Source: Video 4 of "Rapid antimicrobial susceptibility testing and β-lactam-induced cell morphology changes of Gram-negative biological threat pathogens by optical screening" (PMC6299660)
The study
The authors use an automated optical screening instrument (oCelloScope) to image Gram-negative bacteria in broth in microtitre wells, with and without antibiotics, and test whether the images and the values computed from them can be used for antimicrobial susceptibility testing.

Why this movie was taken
It is a no-drug condition, for comparison with wells containing antibiotic. The cells are wild-type Burkholderia pseudomallei ATCC 23343, a human isolate, in cation-adjusted Mueller Hinton broth with TES at 35 °C. Right panel: greyscale time-lapse view of the well; no fluorescent marker is described. Left panel: the instrument's plot for the same well, labelled E1_SESANormalized, against elapsed time (hh:mm). SESA picks out bacteria by contrast against the background and calculates their total surface area. The plot runs from 00:00 to a little past 12 h; its points look about 10 min apart, although the methods state readings every 20 min. No scale bar is shown.

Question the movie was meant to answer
How do the number, shape and arrangement of the bacteria, and the plotted value, behave over time in broth without antibiotic?

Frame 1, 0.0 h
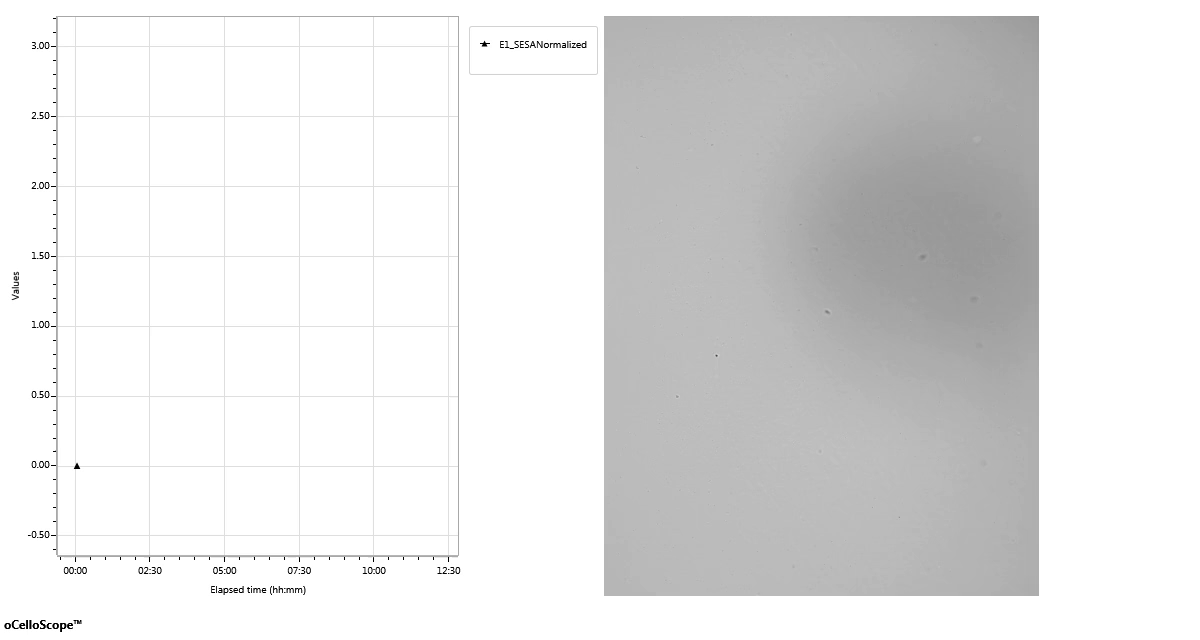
At the start, the well holds a sparse inoculum of *Burkholderia pseudomallei*, probably in lag phase, with cells retooling their metabolism and ribosomes for fresh broth before dividing steadily. Only faint, scattered specks lie in the medium, with no chains, clumps or continuous layer. Many specks are probably single rods or pairs, but at this scale I can't tell them from debris, and the few larger dark particles may not be bacteria. The broad shadow is uneven background, not growth.

This species is a Gram-negative, flagellated soil rod that causes melioidosis. It is known to grow by inserting new peptidoglycan along its side walls, then to divide when an FtsZ ring directs septum building by enzymes including PBP3. Daughters may separate and disperse, or stay attached. Beta-lactams that block PBP3 can let rods elongate without dividing, so cell surface area can rise without cell number rising.

This drug-free well therefore tests what normal growth, division and separation look like, and how SESA tracks them until nutrients or crowding limit growth. The single SESA point sits at zero, most likely the normalised baseline rather than an absence of cells. One frame cannot show whether any cell is growing or swimming.

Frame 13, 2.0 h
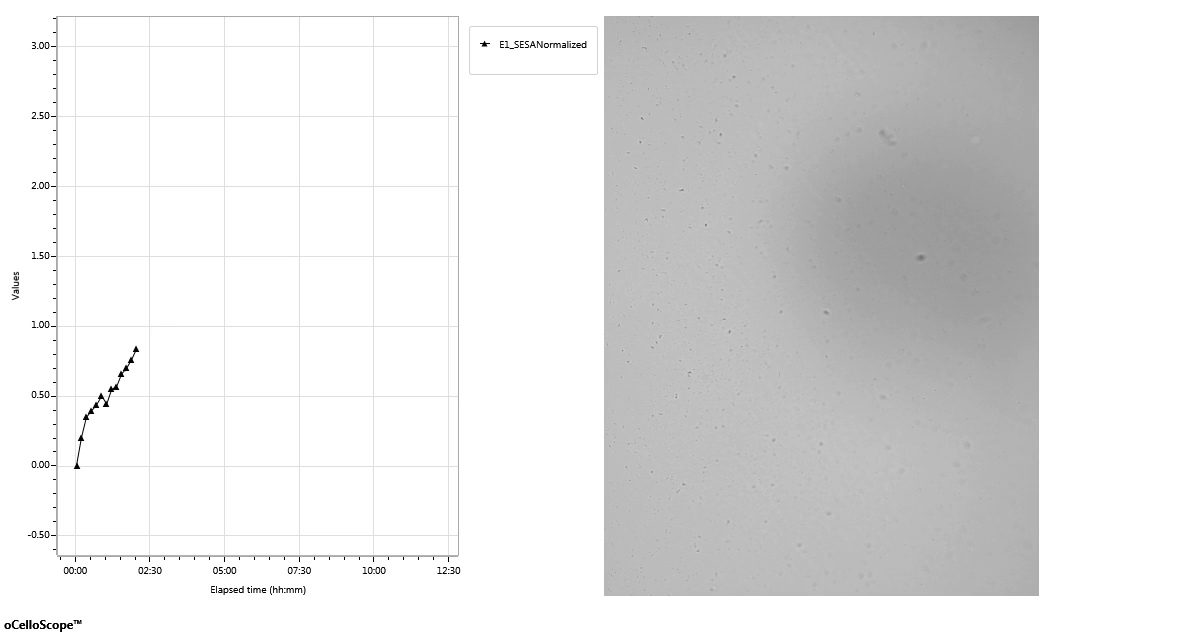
The bacteria are mostly still sinking onto the well floor, and growth, if it has begun, is not yet distinguishable from that settling. Far more small specks now dot the broth than at the start, most of them separate, with no obvious long chains or large clumps. Many come to rest and stay put, as settling rods, pairs or very short groups would.

SESA jumps to about 0.35 within 20 minutes, when few new specks are visible, then after a small dip at 1 h climbs steadily to about 0.84. The jump is probably too early and abrupt for division. The later climb looks like growth, but it need not be: in the study's companion well of this same strain with amoxicillin-clavulanate at 32/16 μg/ml, as many specks gather in the first 2 h and the value reaches about 0.89. Cells there could still enlarge or divide a little before the drug acts, so the comparison does not rule out early growth here.

The drug-free bacteria are probably leaving lag phase, but no individual division is visible. SESA cannot tell newly made surface from cells newly brought into view, nor more cells from longer ones.

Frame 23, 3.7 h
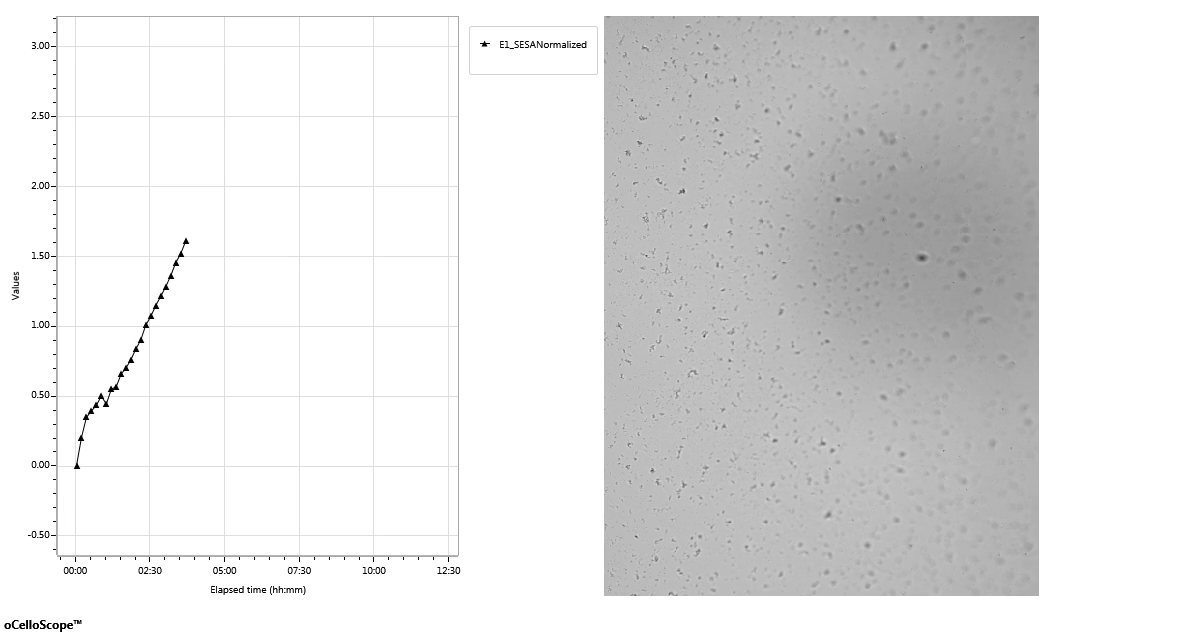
The bacteria are now growing steadily, and their daughters seem to be staying together. Specks are both more numerous and larger than at 2 h: in the sharply focused part of the well, many have become short, bent or irregular marks, probably small groups or short chains of rods. Most specks already settled at 2 h stay in place and thicken, typically about threefold, as expected if cells elongate and divide with their daughters still attached or lying alongside. Simple settling cannot easily explain that enlargement, and in the companion amoxicillin-clavulanate well the settled specks stay small over the same period, so growth is now the main cause. The rounder, softer marks on the opposite side are out of focus, so their size says little.

SESA rises almost straight from 0.84 to about 1.6, with no sign of slowing, so nutrients and space are probably not yet limiting. The visible bacterial area climbs far more steeply than this near-doubling, so the plotted value is probably logarithmic and the straight line means roughly exponential growth. If it is a base-10 logarithm, detected area doubles about every 40 minutes, partly through late settling. Individual septa remain unresolved, so elongation could also contribute.

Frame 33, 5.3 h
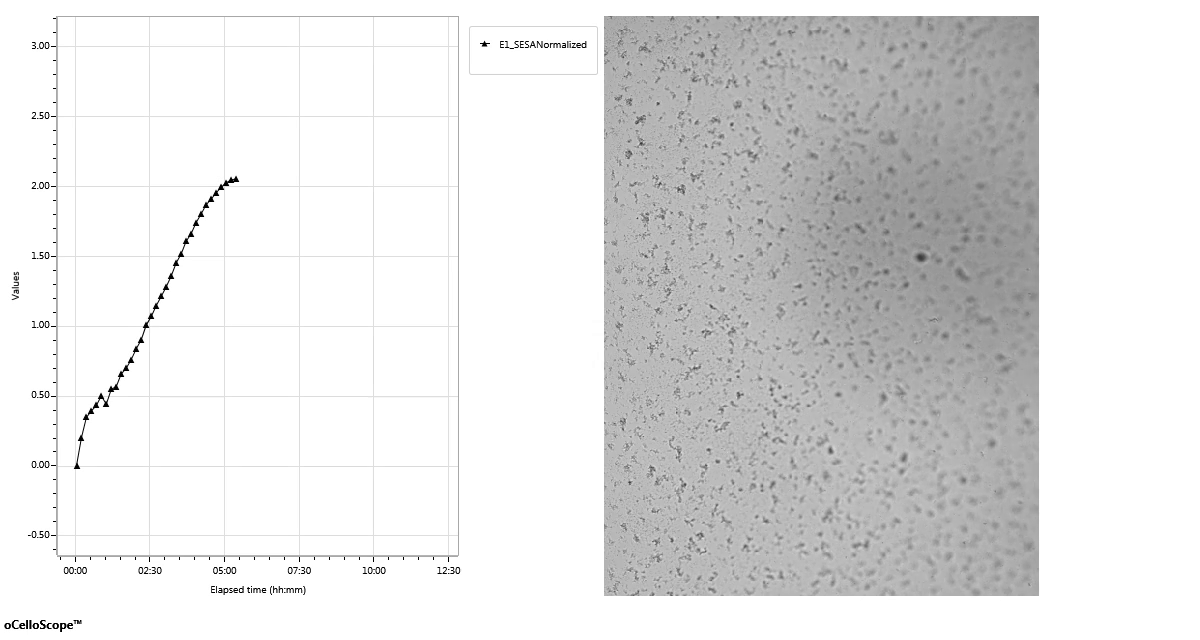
The settled bacteria are building small microcolonies. Many of the short, bent groups seen at 3.7 h stay where they were and thicken into irregular, branched clusters, as expected if rods keep dividing and the daughters remain attached or tangled alongside. Growth in place explains this better than drifting cells colliding, although new arrivals may add some.

By about 5 h, the broth between clusters in the focused area also turns finely grainy, probably because single cells or pairs are accumulating there. So some daughters may be separating while others stay together, though I can't tell whether the loose cells swim.

SESA climbs from 1.6 to about 2.05 but bends over after roughly 4.5 h and is almost flat by the end. Clusters are still filling in, so growth has probably not stopped. Cells that overlap or stack add little visible area, and a grainy background weakens contrast. Falling oxygen or nutrients could also be slowing division; this plot can't separate these causes.

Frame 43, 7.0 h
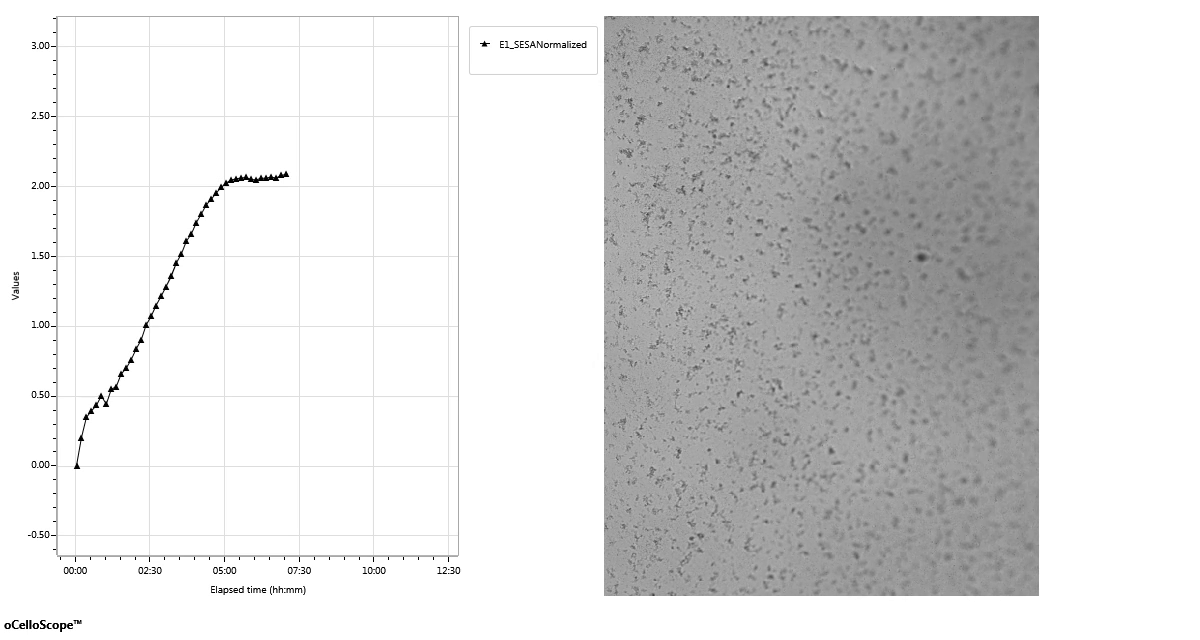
The settled microcolonies thin for a while and then start to recover, while the population as a whole is probably still growing. From 5.3 to about 6.2 h, clusters keep their positions but lose roughly a tenth of their contrast. The loss is uneven: about a third fade by more than 20%, some breaking into smaller pieces, while a few grow denser. A uniform veil should dim them alike, so some cells have probably left the clusters or shifted within them. By 7 h about a fifth have thickened again, and several compact new clumps have formed.

Meanwhile the whole field gradually darkens, probably because bacteria suspended out of the focal plane are multiplying and scattering light, perhaps joined by cells shed from below. Drifting illumination is an unlikely cause: over the same hours, companion wells of this strain with ceftazidime or amoxicillin-clavulanate do not darken.

SESA matches this sequence, holding near 2.05, dipping very slightly at about 6 h and reaching about 2.09. The plateau need not mean stationary phase, because cells that are out of focus, stacked or too faint against cloudier broth go uncounted.

*B. pseudomallei* respires mainly with oxygen, so crowded bottom cells may also slow as oxygen falls while those nearer the air keep dividing. That is a guess, since oxygen is not measured here.

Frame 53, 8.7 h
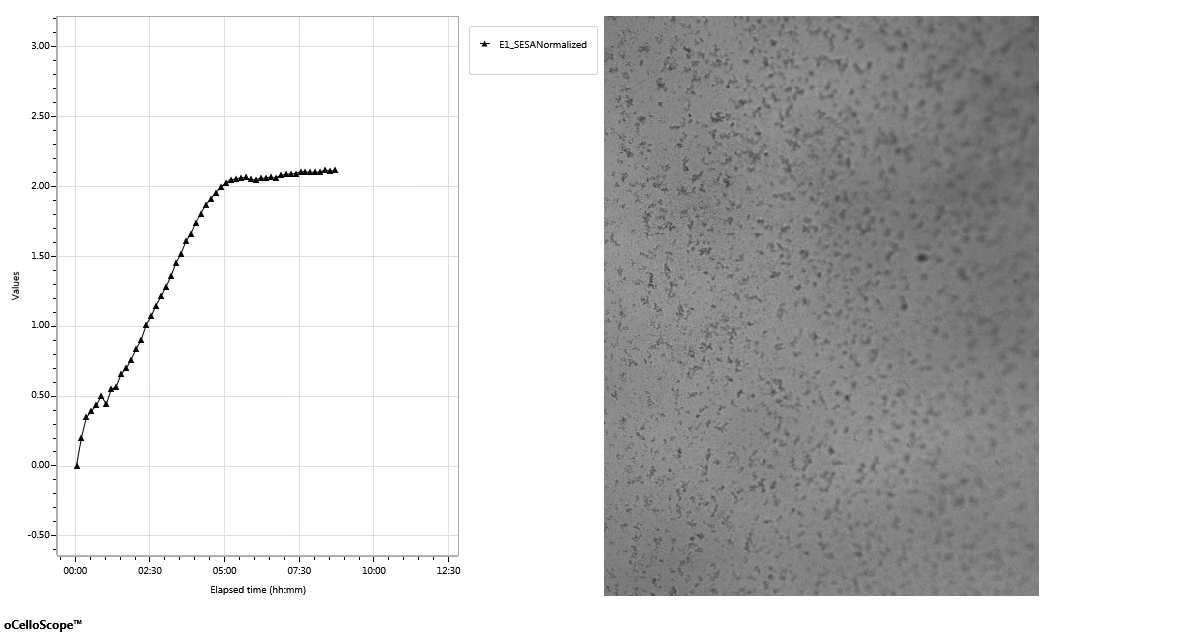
The settled microcolonies are growing again while the broth above them keeps getting denser. From 7.0 to 8.7 h nearly all clusters hold their places, and together they gain roughly a quarter in contrast. The gain is uneven: about 40% thicken by more than 20%, some small clumps swell into compact, dark masses, and others barely change. Scarcely any lose ground, so cells leaving clusters no longer outweigh growth. A thickening veil would weaken contrast, so real thickening may be larger than it looks. Division in place probably drives it, although suspended cells landing on existing clusters could add some.

The field meanwhile darkens gradually, and unevenly: broad shadows spread and shift while some patches stay lighter. A simple fall in lamp brightness should dim everything alike, so suspended bacteria gathering in uneven clouds out of focus fit better, though a changing liquid surface could also contribute. In other static cultures, *B. pseudomallei* can form a pellicle at the air surface [PMC5524735], where oxygen is richest; whether one is starting here is a guess.

SESA creeps only from about 2.09 to 2.12. It registers little of the settled layer's thickening, because denser or stacked cells add little area, and probably misses most growth overhead.

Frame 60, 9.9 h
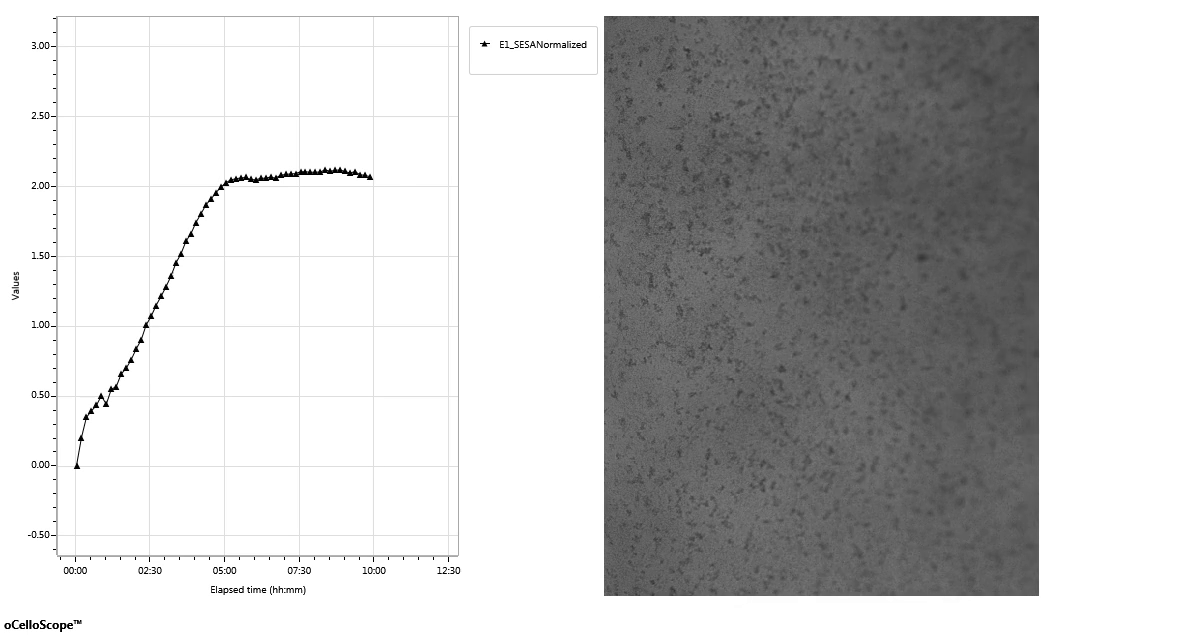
The suspended population is probably still growing, and it now hides the settled microcolonies. The field darkens faster than before 8.7 h, while the sharply focused clusters keep their positions and branched outlines but fade into the background, as expected if denser broth overhead scatters more light.

A dense shadow appears at one edge near 9.5 h and has left that spot within about 10 minutes, when another broad shadow lies further along the same edge. Division cannot make or clear a patch that fast, so a cloud or raft of bacteria is probably drifting past out of focus. It could be a loose piece of surface pellicle, but that is a guess.

SESA peaks near 2.12 at about 8.8 h, then slips to about 2.07. Cell death is an unlikely reason: the clusters stay intact, and widespread lysis should clear the broth. More likely, fading contrast makes SESA miss bacteria that are still there, so here the value falls while biomass probably rises.

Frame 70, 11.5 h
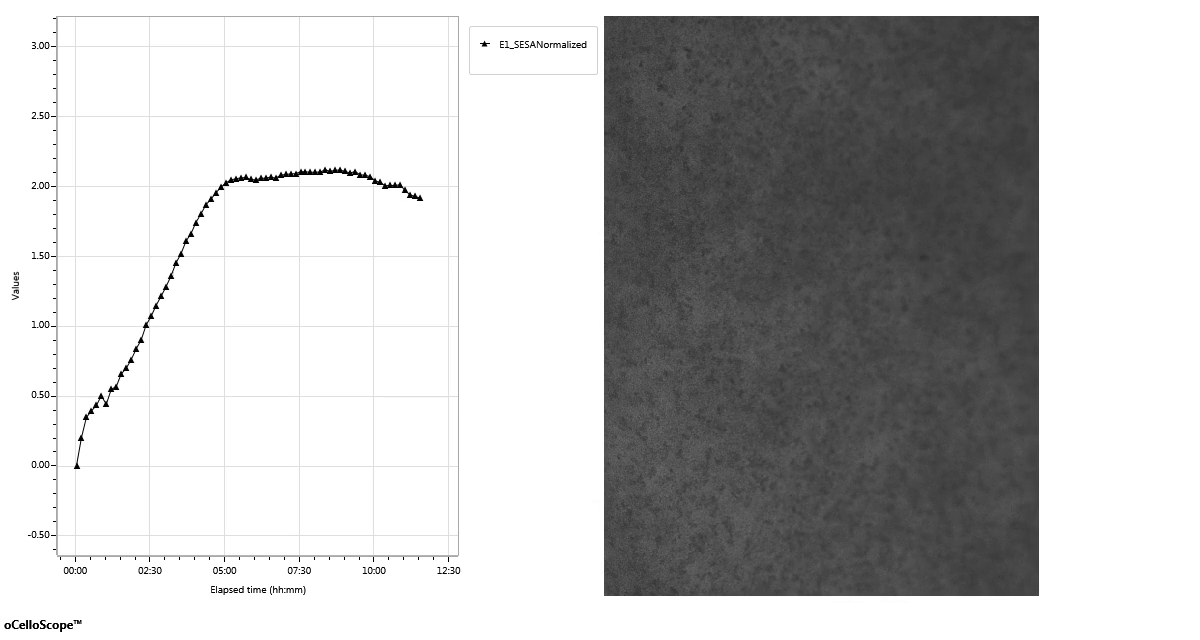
The bacteria overhead are probably still increasing, or gathering into a thicker surface layer, and are veiling the settled microcolonies almost completely. The field keeps darkening while clusters that can still be followed hold their places and fade. The fading is widespread rather than confined to a few clusters, and the broth darkens instead of clearing, which favours a light-scattering veil over clusters dissolving or lysing. Nothing clearly inert is available for comparison, since even the largest dark particle had thickened along with its neighbours during the first 5 h and so is probably bacterial. By 11.5 h many clusters are too faint to judge, so some shedding can't be excluded. The finer grain between them could be loose cells or camera noise in dim light.

Broad shadows still come and go: one crosses between the fading clusters near 10.4 h and is gone by 10.7 h, so part of the suspended mass is probably mobile, carried by currents or by swimming cells.

SESA falls from about 2.07 to 2.01, pauses from roughly 10.3 to 10.8 h, then drops to about 1.92. That decline probably tracks lost contrast, not lost bacteria; viability isn't measured here.

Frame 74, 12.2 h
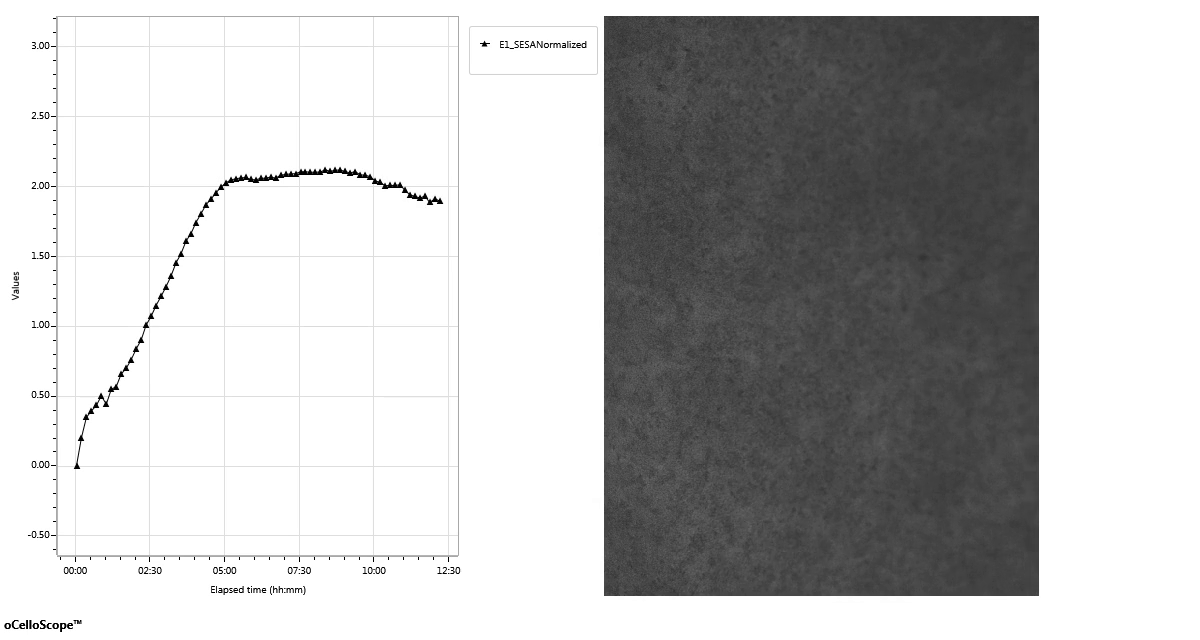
The bacteria changed little over this last interval: the settled microcolonies stay in place under the veil, and the suspended population is probably thickening only slowly. The field darkens slightly more and the clusters lose a little more contrast, but those that can still be followed hold their positions. Growth overhead may be slowing toward stationary phase as oxygen or nutrients run short, or further growth may simply add little to an already dim view. These images can't separate the two.

SESA wavers between about 1.93 and 1.89 and ends near 1.90. The net change is no larger than the jitter between readings, so its earlier fall has at least slowed.

Across the whole movie, drug-free cells went from scattered specks to compact, branched clusters beneath increasingly dense broth, with no obvious long filaments, though single cells were never resolved. SESA followed visible growth from about 2 to 5 h; before that it could not be told from settling, and afterwards it probably stopped reporting total biomass.

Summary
*B. pseudomallei* rods grow by elongating and dividing, and daughters may then disperse or stay together. In this drug-free well, sparse specks at 0 h become many small, mostly separate ones by 2 h, largely by settling: a companion well of the same strain with amoxicillin-clavulanate (32/16 μg/ml) gains as many specks and as much SESA by then. From about 2 h the settled specks enlarge in place, about threefold by 3.7 h, while specks in that treated well stay small. SESA climbs almost straight to about 4.5 h. The specks become branched microcolonies by 5.3 h, with finer grain between them that is probably loose cells.

The microcolonies then thin unevenly until about 6.2 h, recover, and thicken by roughly a quarter from 7.0 to 8.7 h, while SESA barely changes and peaks near 2.12 at about 8.8 h. The field darkens gradually from about 5 h, and faster after 8.7 h, probably because suspended or surface bacteria scatter more light. By 12.2 h this veil nearly hides the microcolonies and SESA has slipped to about 1.90. I saw no sign of mass lysis.

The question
The movie answers this partly. Number and arrangement are clear early on: few specks at 0 h, many more by 2 h and 3.7 h, and compact, crowded clusters from 5.3 h. Shape is only partly answered: the long filaments plain in the companion ceftazidime well are absent, but single rods and septa are never resolved, so modest elongation or short chains can't be excluded. SESA rises with settling at first and with visible growth from about 2 to 5 h. It probably has a logarithmic scale, plateaus near 2.1, then declines after about 9 h as the view darkens (9.9 and 12.2 h). The late fall is probably lost contrast, not lost bacteria. The movie measures neither viability nor total biomass.

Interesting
1. Groups enlarge in place from 2 to 5.3 h, so daughters may be held together by incomplete separation, adhesion or matrix. I'm fairly confident of growth in place, but not of the cause. Clustering seems strain-dependent: the companion drug-free well of strain 1651 stays finely dispersed, and later imaging with the same kind of instrument found that aggregation without drug varies between strains [PMC7364477]. High-magnification time-lapse with membrane and matrix stains, or a brief dispersal treatment, would separate the causes.

2. Microcolonies thin from about 5.3 to 6.2 h, just as the broth begins to darken, then grow again by 8.7 h. Some cells may leave for the broth, or a nutrient or oxygen shift may briefly slow them. The dip and recovery are fairly clear; the cause is a guess, and a thickening veil contributes to the dip. Labelled cells, oxygen probes, and plate counts from top and bottom would test it.

3. Broad shadows cross the well and clear within minutes near 9.5 and 10.4 h. They could be swimming clouds, convection or loose pellicle. I'm moderately confident that something out of focus is moving, but unsure what. Side-view imaging, a flagellar mutant and cell-free broth controls would help.

